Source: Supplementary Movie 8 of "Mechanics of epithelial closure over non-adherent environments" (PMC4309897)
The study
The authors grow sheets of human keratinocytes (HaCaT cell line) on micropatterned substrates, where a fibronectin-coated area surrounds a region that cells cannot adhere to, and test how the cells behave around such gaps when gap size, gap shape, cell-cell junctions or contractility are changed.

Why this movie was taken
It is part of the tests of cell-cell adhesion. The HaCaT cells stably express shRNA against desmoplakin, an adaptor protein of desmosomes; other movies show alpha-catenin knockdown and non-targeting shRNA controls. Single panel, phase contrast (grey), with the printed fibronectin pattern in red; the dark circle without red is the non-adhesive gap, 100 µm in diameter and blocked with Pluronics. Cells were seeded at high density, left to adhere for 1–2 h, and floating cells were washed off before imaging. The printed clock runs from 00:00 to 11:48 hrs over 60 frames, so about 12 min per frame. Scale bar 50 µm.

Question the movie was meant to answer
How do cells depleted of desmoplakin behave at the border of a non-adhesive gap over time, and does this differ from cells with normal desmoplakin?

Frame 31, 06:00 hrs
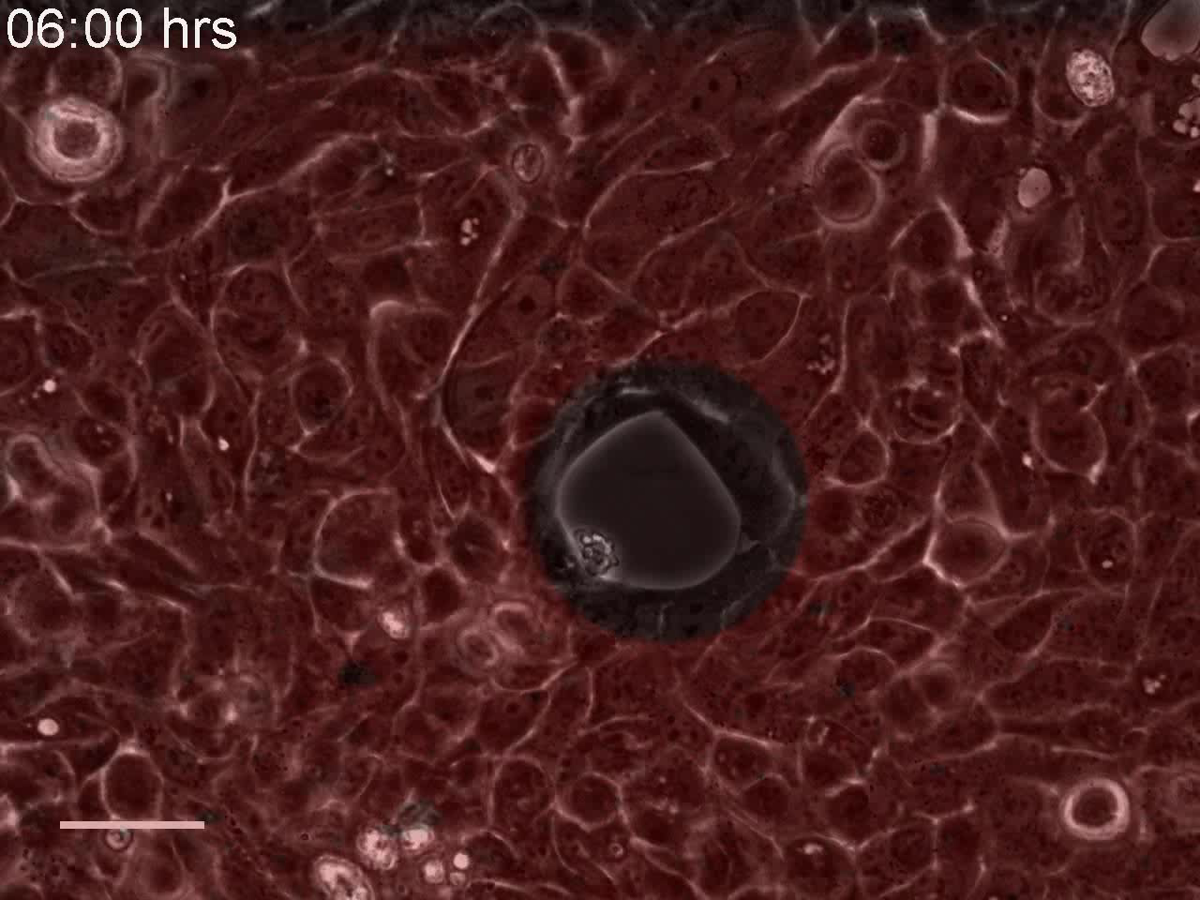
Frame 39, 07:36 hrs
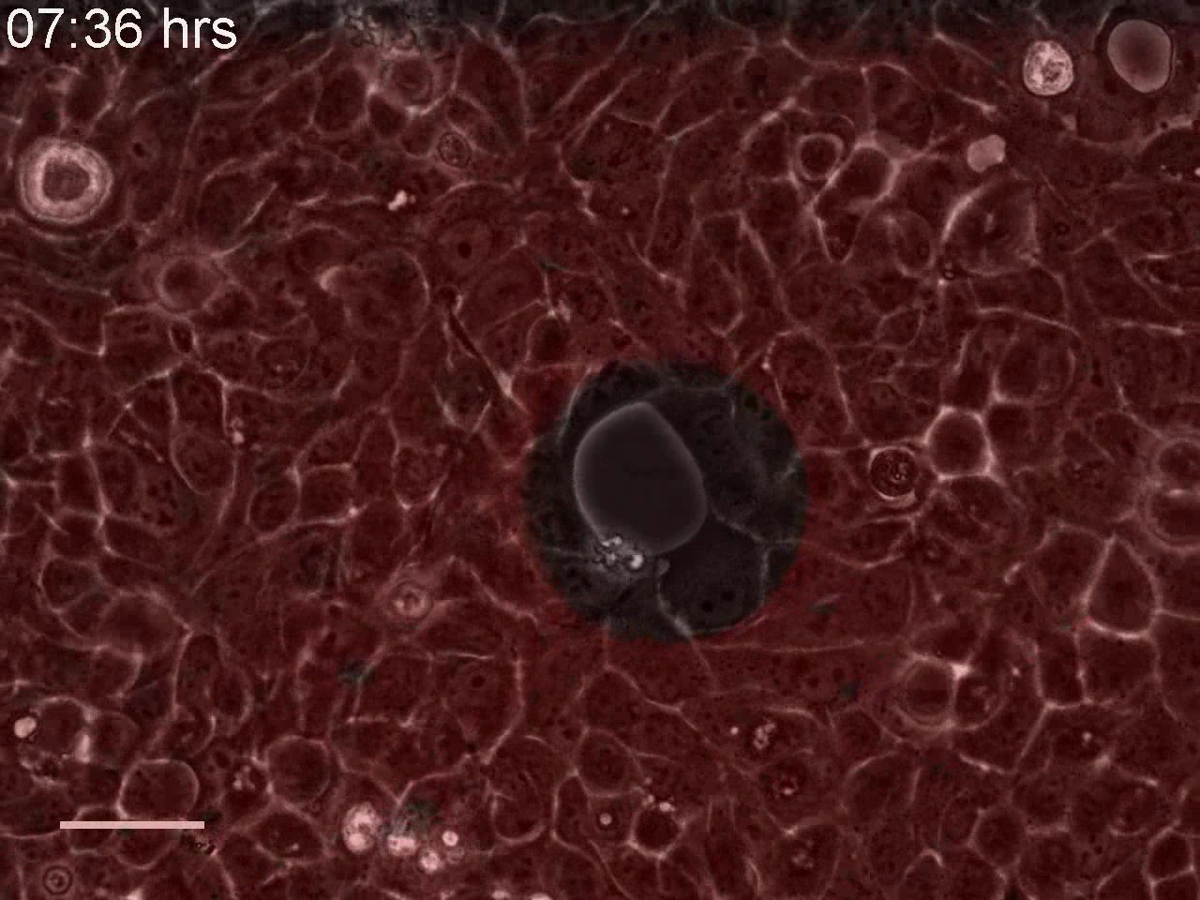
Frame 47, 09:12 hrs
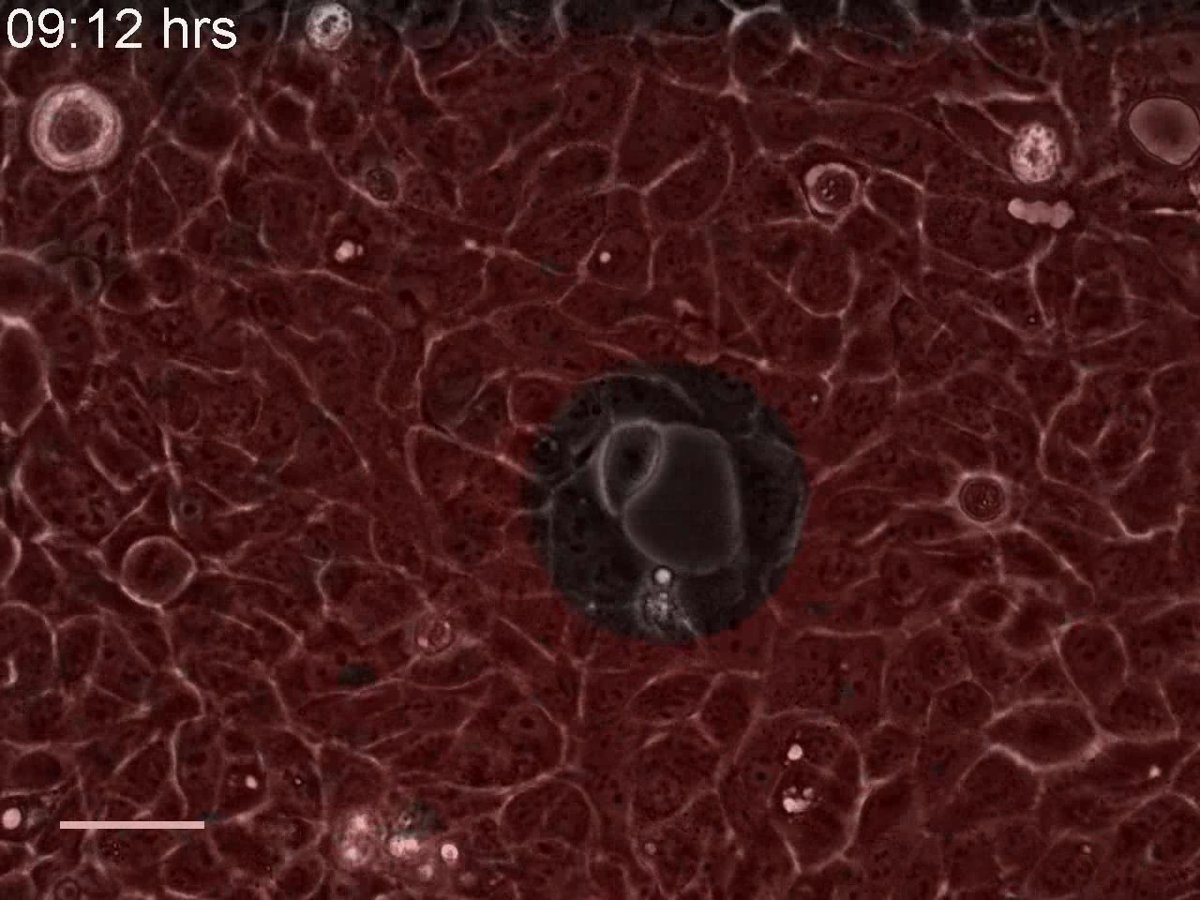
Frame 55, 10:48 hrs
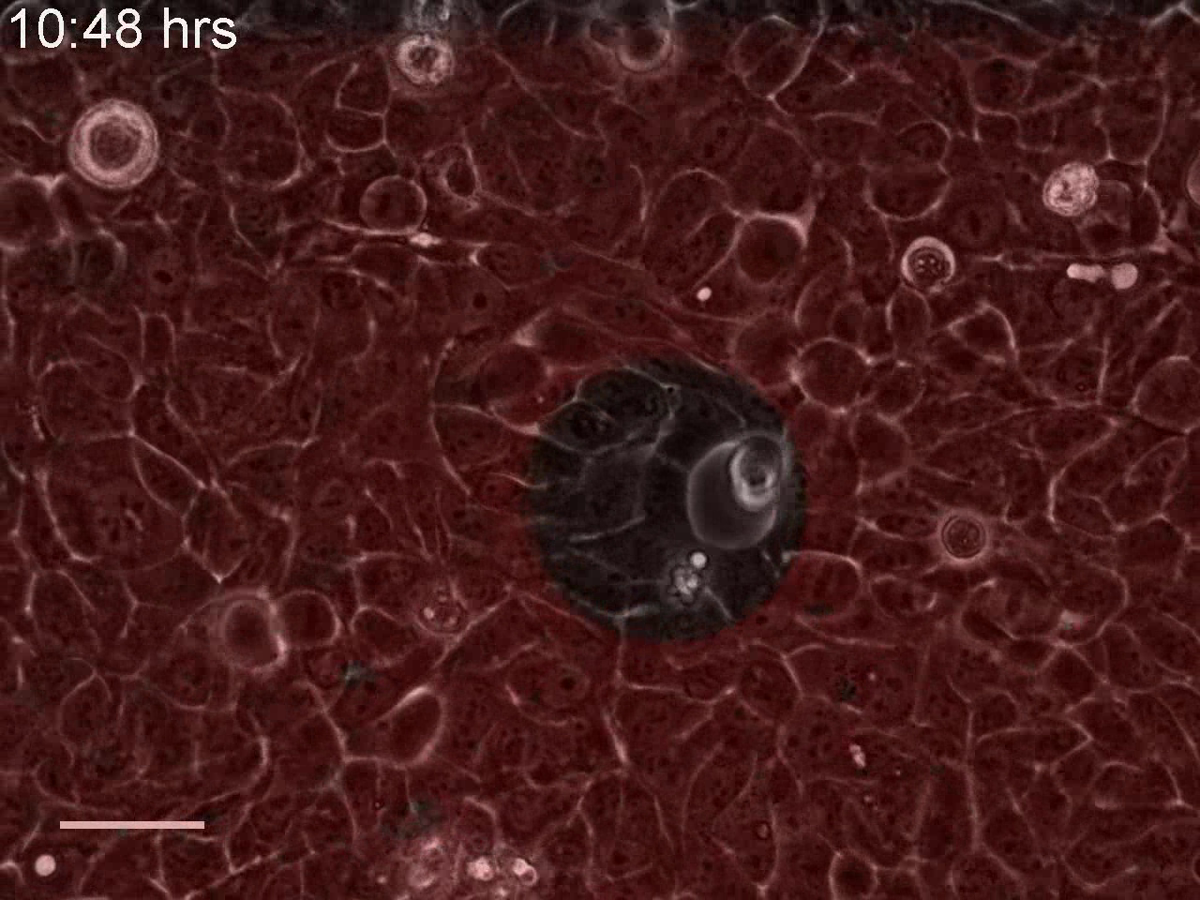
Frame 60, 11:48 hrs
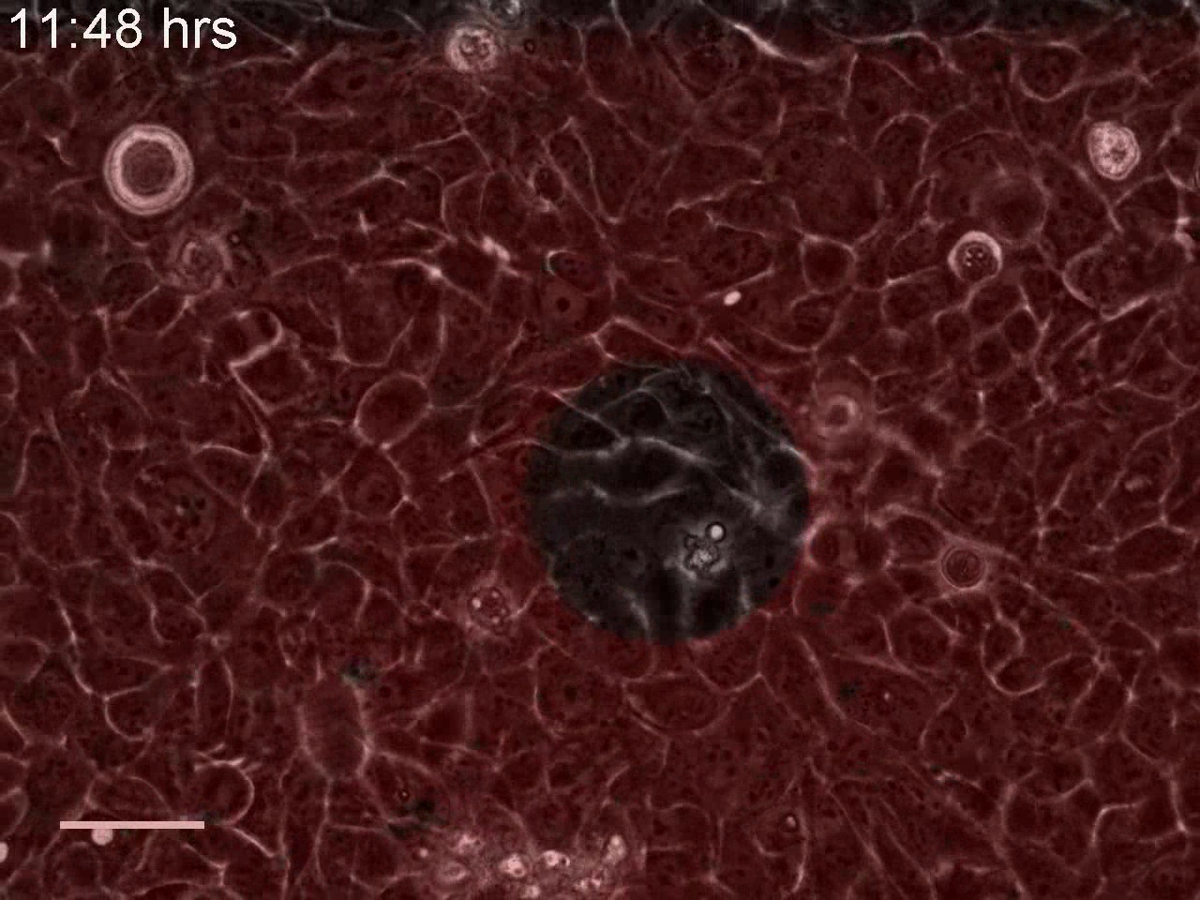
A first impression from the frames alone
A small, sharply round granular cell sits inside the sheet for about 5 h without dividing or flattening: possible cell-in-cell (entosis-like) structure. Seen: a granular round body is faint at 06:00 and distinct by 06:24. It stays round until at least 11:00, while neighbours divide, change shape and exchange borders around it. At 07:00-07:36 a bright crescent caps one side, and later a pale ring surrounds it. Ordinary rounded cells in this movie split or flatten within about 1 h, so simple mitosis is unlikely. Known: entosis needs cadherin-catenin contacts and actomyosin contraction, and it leaves a round inner cell with a crescent-shaped vacuole or host nucleus. Inference: one cell may have been internalised in a sheet with weakened desmosomes but intact adherens junctions. A mitotically arrested, dying or basally trapped cell is also possible. The notes do not mention it.

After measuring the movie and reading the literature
A skin cell stays round inside the sheet
One skin cell rounds up inside the living sheet and stays a sharp, grainy ball for almost six hours while its neighbours carry it along; whether it sits inside another cell cannot be seen here, and cell-in-cell structures are already reported for this cell line.

Whether this cell is inside another cell cannot be tested here: that needs z-stacks with membrane and DNA labels. What can be tested is whether the round cell is real, where it came from, and whether it recurs.

It is real. One body just right of the gap is visible in 30 of 30 frames from 06:00 to the end at 11:48, about 5.8 h. It is 15-17 µm across for most of that time. A flat cell lies at the spot, becomes granular, and is round by frame 33, so arrival from the medium is unlikely. It drifts with the tissue (flow correlation 0.88 and 0.93), although it travels 10 µm further in one direction. Its inside is grainier than 4 of 4 rounded or dividing cells measured, which makes simple mitosis unlikely; its halo is weaker than that of one loose cell but overlaps those rounded cells. Over 36 min its inside pattern persists more than flat sheet (median 0.67 against 0.45 in 64 patches), except at frames 34 and 37, where it persisted less.

Bright crescents cap it between 07:00 and 08:00, and a thin rim, then a pale ring with converging neighbour borders, surrounds it. These fit a vacuole in a host cell, but also a cleft between cells and defocus. No host nucleus is identified. A dying cell held between neighbours explains the images about as well (40%) as enclosure (35%).

Of 5 other movies, 1 has a close match: in unmodified cells (Movie 3) a round body with crescents sits apparently within a larger cell for about 14 h. Desmoplakin loss is therefore not required for such a body. In two late frames each of control Movies 1 and 9, no sharp match was seen, only haloed round cells; Movies 7 and 11 were viewed too coarsely to judge. Any difference in frequency is untested because the automatic count failed.

The passages searched in the source paper do not mention such bodies, and Figures 1-4 and the supplement do not mark them. The nearest paper opened describes entosis with this appearance and time scale in attached A431 and MCF7 cells, and cites a study of entosis in HaCaT itself, which was not opened.

Verdict: a real, retained round cell; cell-in-cell is possible and would be a known phenomenon in this line. Only the desmoplakin-depleted setting would be new, from one cell.

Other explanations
1. Dying or stressed cell held between or above neighbours without enclosure, i.e. slow or failed extrusion (about 40%). For: converging borders, pale ring and softer texture from about frame 46, more persistent inside pattern. Against: not shed and not fragmented by 11:48; pattern still changing at frames 34 and 37. 
2. Mitotic arrest (about 8%). For: size, roundness, ring brightness overlapping rounded cells. Against: no plate visible, coarser inside than 4 of 4 rounded cells. 
3. Terminally differentiating cell moving up (about 8%). No marker to test it. 
4. Loose cell or debris on the sheet (about 8%). For: 10 µm of extra drift. Against: origin in place, flow coupling, halo below the one loose cell measured. 
5. Image artefact (under 1%): 30 of 30 frames, moves with tissue. 
6. Separate question, does desmoplakin loss cause it: not testable. One close match in unmodified cells shows loss is not required; but sharp bodies were 2 to 3 in the knockdown movie and none seen in two frames each of Movies 1 and 9, so a change in frequency is not excluded.

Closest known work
Nearest opened: PMC5624876 (passages): entosis in attached A431 and MCF7 cells at 1.5-2%; round inner cell, vacuole, crescent host nucleus; stage I about 1 h with suspension-cell size, stage II about 7 h; 9 of 13 inner cells degraded, 4 left. Same: roundness, size class, hours-long persistence. Differs: they showed enclosure by electron microscopy. It says similar findings were described in HaCaT, citing Garanina, Khashba and Onishchenko 2015, 'Stages of Cell Cannibalism - Entosis - in Normal Human Keratinocyte Culture'; that paper was not opened (title search, a check, did not return it). 
PMC5505699 (passages): mitotic cells enter attached neighbours after Cdc42 depletion, reduced by alpha-catenin depletion. Differs: no sign that this body was in mitosis, though a neighbour rounds and elongates beside it in frames 34-35. 
PMC6695441 (passages): normal tissue cell lines take up heat-killed cells of the same line. Differs: added dead cells. 
PMC4090201 (abstract only): desmoplakin loss raises contractility in mouse keratinocytes; no cell-in-cell claim there. 
Left as new: only the desmoplakin-depleted setting and the in-place start, in one cell, with enclosure unproven.

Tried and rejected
Automatic count of long-lived round bodies: found this body but linked ordinary cells (175, 202 and 60 long tracks), so no rate is given; an earlier version returned nothing. First texture correlation broke at jumps of the fitted centre; replaced by a matched test against 64 sheet patches, which supports stability only from frame 40. Neither is used to call the cell dead. The diameter drop at frame 56 is not used as shrinkage. The earlier tally of 2 of 5 movies was narrowed to 1 of 5 after full-resolution viewing.

